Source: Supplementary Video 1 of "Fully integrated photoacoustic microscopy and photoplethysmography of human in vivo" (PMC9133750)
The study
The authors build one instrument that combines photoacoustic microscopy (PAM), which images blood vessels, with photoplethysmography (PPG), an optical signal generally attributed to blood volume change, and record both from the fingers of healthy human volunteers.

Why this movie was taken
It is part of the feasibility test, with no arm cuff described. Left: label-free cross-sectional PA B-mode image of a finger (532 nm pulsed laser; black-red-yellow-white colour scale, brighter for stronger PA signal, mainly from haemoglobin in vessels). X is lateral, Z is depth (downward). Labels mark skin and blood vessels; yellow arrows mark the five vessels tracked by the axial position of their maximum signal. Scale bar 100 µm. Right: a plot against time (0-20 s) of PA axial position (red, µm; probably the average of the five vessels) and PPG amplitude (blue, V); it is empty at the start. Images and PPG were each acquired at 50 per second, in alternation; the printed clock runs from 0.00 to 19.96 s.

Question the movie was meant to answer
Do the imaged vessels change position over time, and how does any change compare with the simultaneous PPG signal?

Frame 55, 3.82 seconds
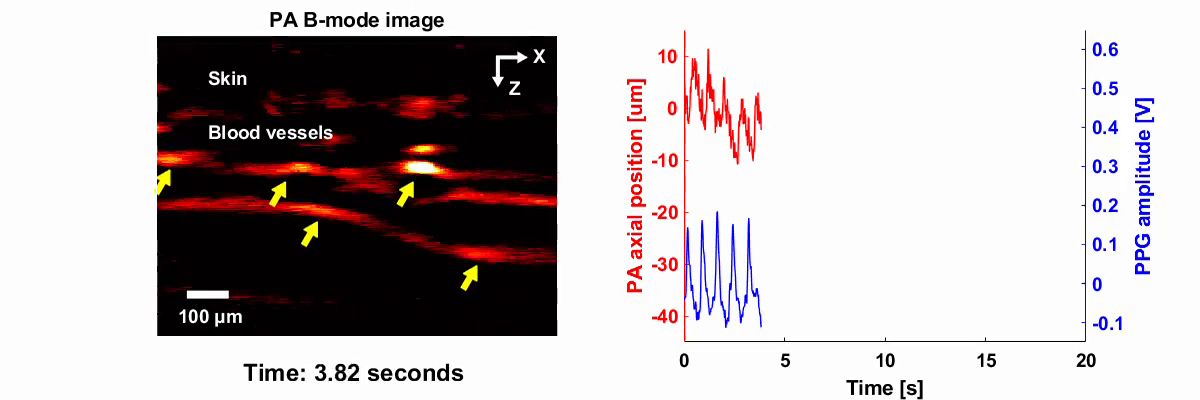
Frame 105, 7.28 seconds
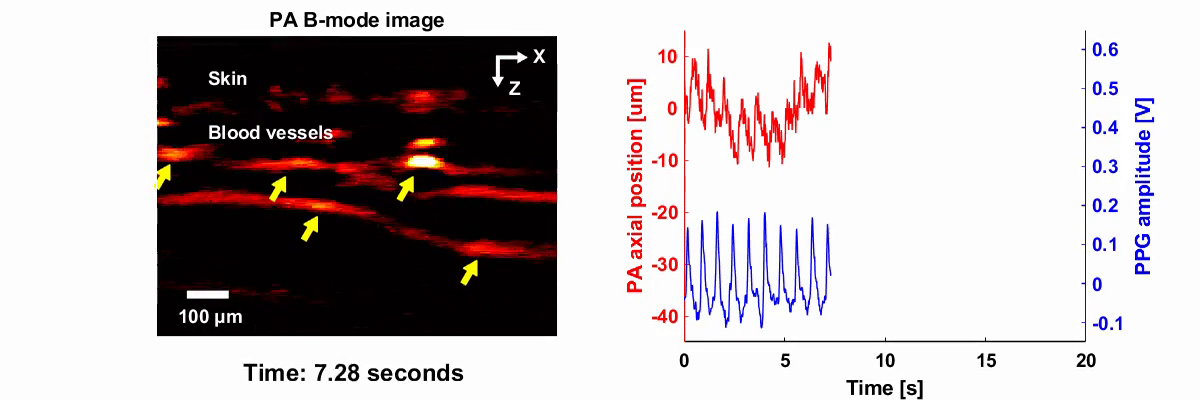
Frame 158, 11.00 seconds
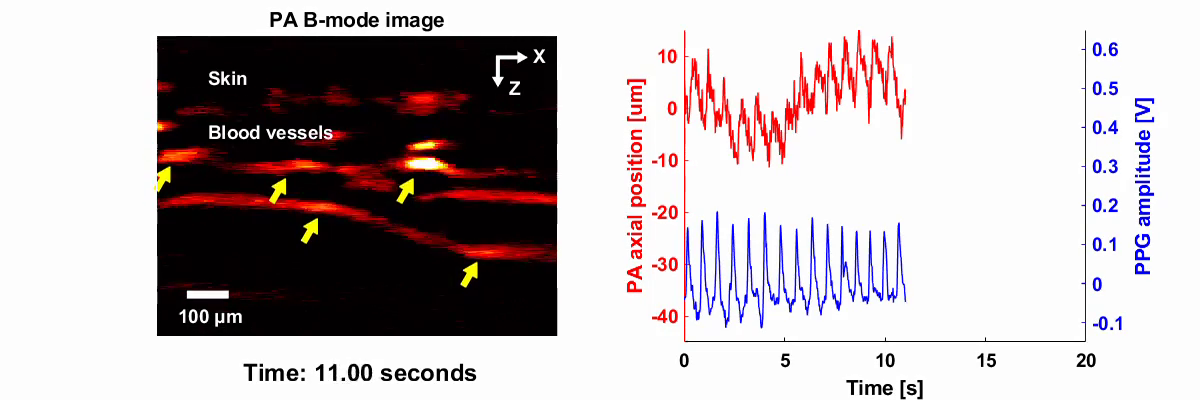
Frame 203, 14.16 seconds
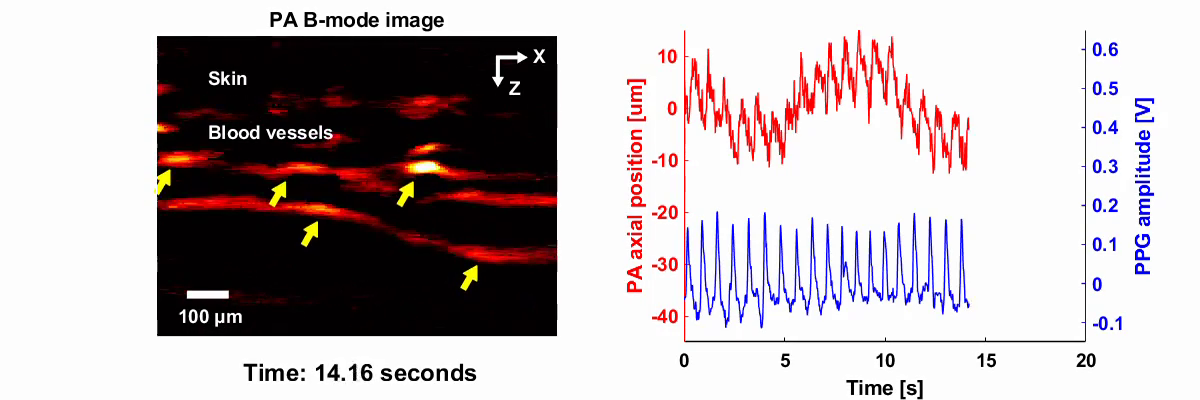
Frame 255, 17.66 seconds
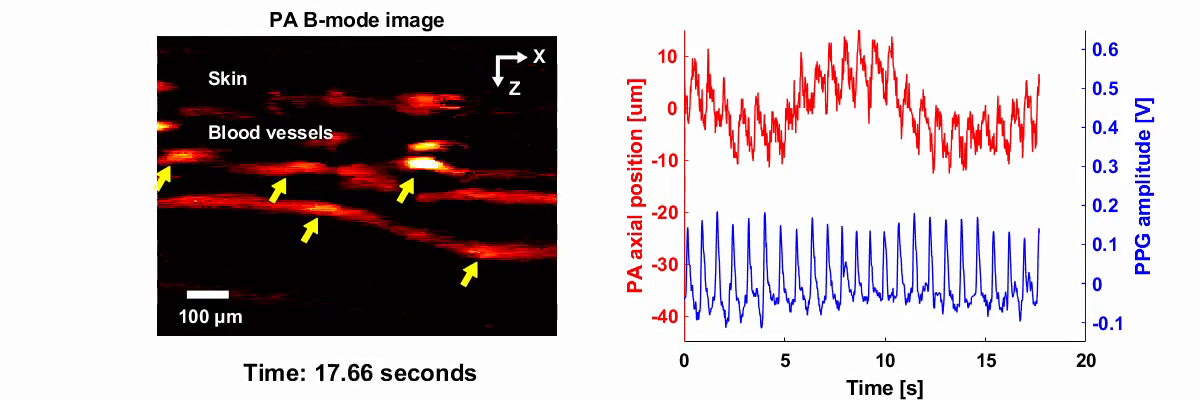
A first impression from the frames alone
The depth motion seems to speed up and slow down a few beats before the PPG, as if the two records were offset by about 2-3 s. Seen: from about 4 to 7 s the delay shrinks by roughly 0.3 s while PPG beats stay near 0.8 s apart, so the dermal jumps must be spaced nearer 0.7 s. PPG intervals shorten to about 0.7 s only afterwards (7-11 s). As the delay lengthens again near 9.5-11 s, the dermal rhythm must already be slowing, whereas PPG slows clearly at 11-14 s. Inference: one heart cannot give two rhythms, and tissue cannot anticipate beats. A fixed offset of about three beats between the records would turn ordinary heart-rate variation into the observed delay drift. If so, the true delay could be constant, and the surfaceward jump could be a simple systolic lift. The numbers are read from plots and are approximate.

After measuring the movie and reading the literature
Two "simultaneous" pulse records sit two seconds apart
In this one 20-second finger recording, the vessel-movement trace and the optical pulse trace show the same heartbeats, but the optical trace sits about 2 seconds (three beats) late, so the delay that seems to wander between them is best explained as a timing fault in the records, not biology.

What could not be tested comes first: there is one recording, no raw file and no shared trigger, so the cause of the fault, and whether it recurs, are unknown. Figure 5 is inconclusive: its peaks fit zero offset, its troughs do not.

One heart drives both the small up-and-down motion of finger vessels and the optical pulse under the same probe, so beat spacing should change in both at once. Here the vessel trace speeds up and slows down about two seconds before the PPG.

I digitised both plotted traces and timed 27 beats in each. Taken at face value, the vessel upstroke follows the PPG peak by 0.15 s, then 0.30, 0.00, 0.27 and finally -0.13 s. Only 5 of 27 beats lie within 0.05 s of the mean delay. Pairing each vessel beat with the PPG beat three later puts 24 of 24 there, with scatter 17 ms. Both halves of the record give the same value, -2.11 s. Waveform correlation rises from -0.27 to 0.81 at 1.98 s. None of 20,000 random slow delays did as well.

The sharpest test asks whether the apparent delay is predicted by beats that have not yet happened. It equals the sum of the next three PPG intervals with slope 0.987 +/- 0.034. Past intervals predict it much less well (61-64 ms left, against 17). Tissue cannot anticipate the heart, but displaced records would look exactly so. Thumb pulse-arrival time normally varies by about 4.5 ms (PMC6774289).

Tracking the vessels in the images against the printed clock reproduces the plotted vessel trace at zero lag (r 0.96). Four of four vessels timed, and the skin, give the three-beat offset against the PPG. So the mismatch lies between the two records.

Several measures are weaker: interval correlation cannot separate two beats from three, pulse feet tie three with four, and image waveform correlation slightly prefers 2.76 s. I keep three beats because the best-timed landmarks favour it in 21 of 24 and 18 of 23 beats.

The size, 1.98-2.03 s by landmark, is close to 100 samples at 50 Hz. A buffer or unequal cropping would do this, but that is inference, and so is the idea that the true motion is a lift at the PPG upstroke.

The paper calls the signals "completely in phase" and plots the drift unremarked in Figure 4b. Its heart-rate result survives, since a fixed offset leaves frequency unchanged. For this recording, the phase statement does not. Aligning records by heartbeat is a known method (PMC9145353); only its application here is new. This is a timing artefact, not new biology.

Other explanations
1. Zero offset with a physiologically drifting delay (pulse-arrival modulation near 0.1 Hz): about 2%. For: heart rate oscillates with a 9-10 s period, and in a narrow-band rhythm a lead can resemble delay modulation; a free sinusoid plus trend leaves 0.039 s. Against: a causal model with free weights on the past three PPG intervals leaves 0.064 s, past four 0.061 s, while a single future sum leaves 0.017 s; thumb pulse-arrival SD was 4.5 ms in 0.1 Hz breathing (PMC6774289), about 30 times smaller than 133 ms; no surrogate matched. Not excluded by a trigger.
2. Offset of 2 or 4 beats: about 4%. For: the weaker measures listed above. Against: SD 0.049-0.050 s against 0.017, and 21 of 24 and 18 of 23 beats prefer 3.
3. Delay set by tissue baseline or contact pressure: about 1%. Delay correlates with PA baseline (r -0.59), but baseline plus PPG interval leaves 0.097 s, and after the shift the correlation is -0.23.
4. Digitising, beat-picking or movie-sampling error: under 1%. Image tracks give three beats too.
5. Clock-rate mismatch: rejected; both halves give the same mean within 1 ms.

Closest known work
Nearest for the method: PMC9145353 (opened, passages): finds the sync delay between two records of the same heart by cross-correlation and compares it with RR-interval warping. Same principle; it uses two ECG leads. So the method is known.
Nearest for the data: PMC9133750 (source, opened): plots the traces and calls them in phase.
WHAT IS LEFT AS NEW: only the application, that the PA and PPG traces of this one published recording are displaced by about 2 s.
PMC12467494 (opened, passages): 2025 review repeats that the two traces "match well"; no offset in the passages read.
PMC8259315 (opened, passages): same group, same peak tracking in fingers; no simultaneous PPG.
PMC6774289 (opened, passages): thumb pulse-arrival SD 4.5 ms, against the physiological rival.
PMC5643323 (opened, passages): capillary video synchronised to ECG within 1 ms; no depth motion.
PMC9854800 (opened, passages): finger camera and PPG with hardware sync pulses.
PMC4440202 (abstract only): green PPG attributed to elastic deformation of the capillary bed.

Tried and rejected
- First script failed on an import, one on an interpolation bound; both rerun.
- Trace-tip clock unusable; replaced by digit reading, correct on five frames not used as templates.
- Interval correlation: 2 and 3 beats tie (0.86, 0.85); smoothed residuals favour 2. Not decisive.
- Foot landmark on matched beats: 3 and 4 tie. Peak landmark: 21 of 24 pairs within 0.05 s, 14 of 23 beats prefer 3 over 4.
- Free weights on the next three intervals were 0.83, 1.36, 0.75, uneven, probably because neighbouring intervals are strongly correlated (not tested); their fixed sum fits with slope 0.987.
- Image-derived cross-correlation 2.76 s (0.78) against 1.98 s (0.77); beat delays from the same images favour three.
- Slow baselines gave no usable lag (0.51 at 0.5 s).
- A cross-correlation peak near -7.1 s (0.74) is about one heart-rate cycle away; delay SD there is 0.095 s or more.
- Fig. 5 as a control: peaks favour zero, troughs do not. Inconclusive.
- Supplementary Fig. 2a: could not be displayed.

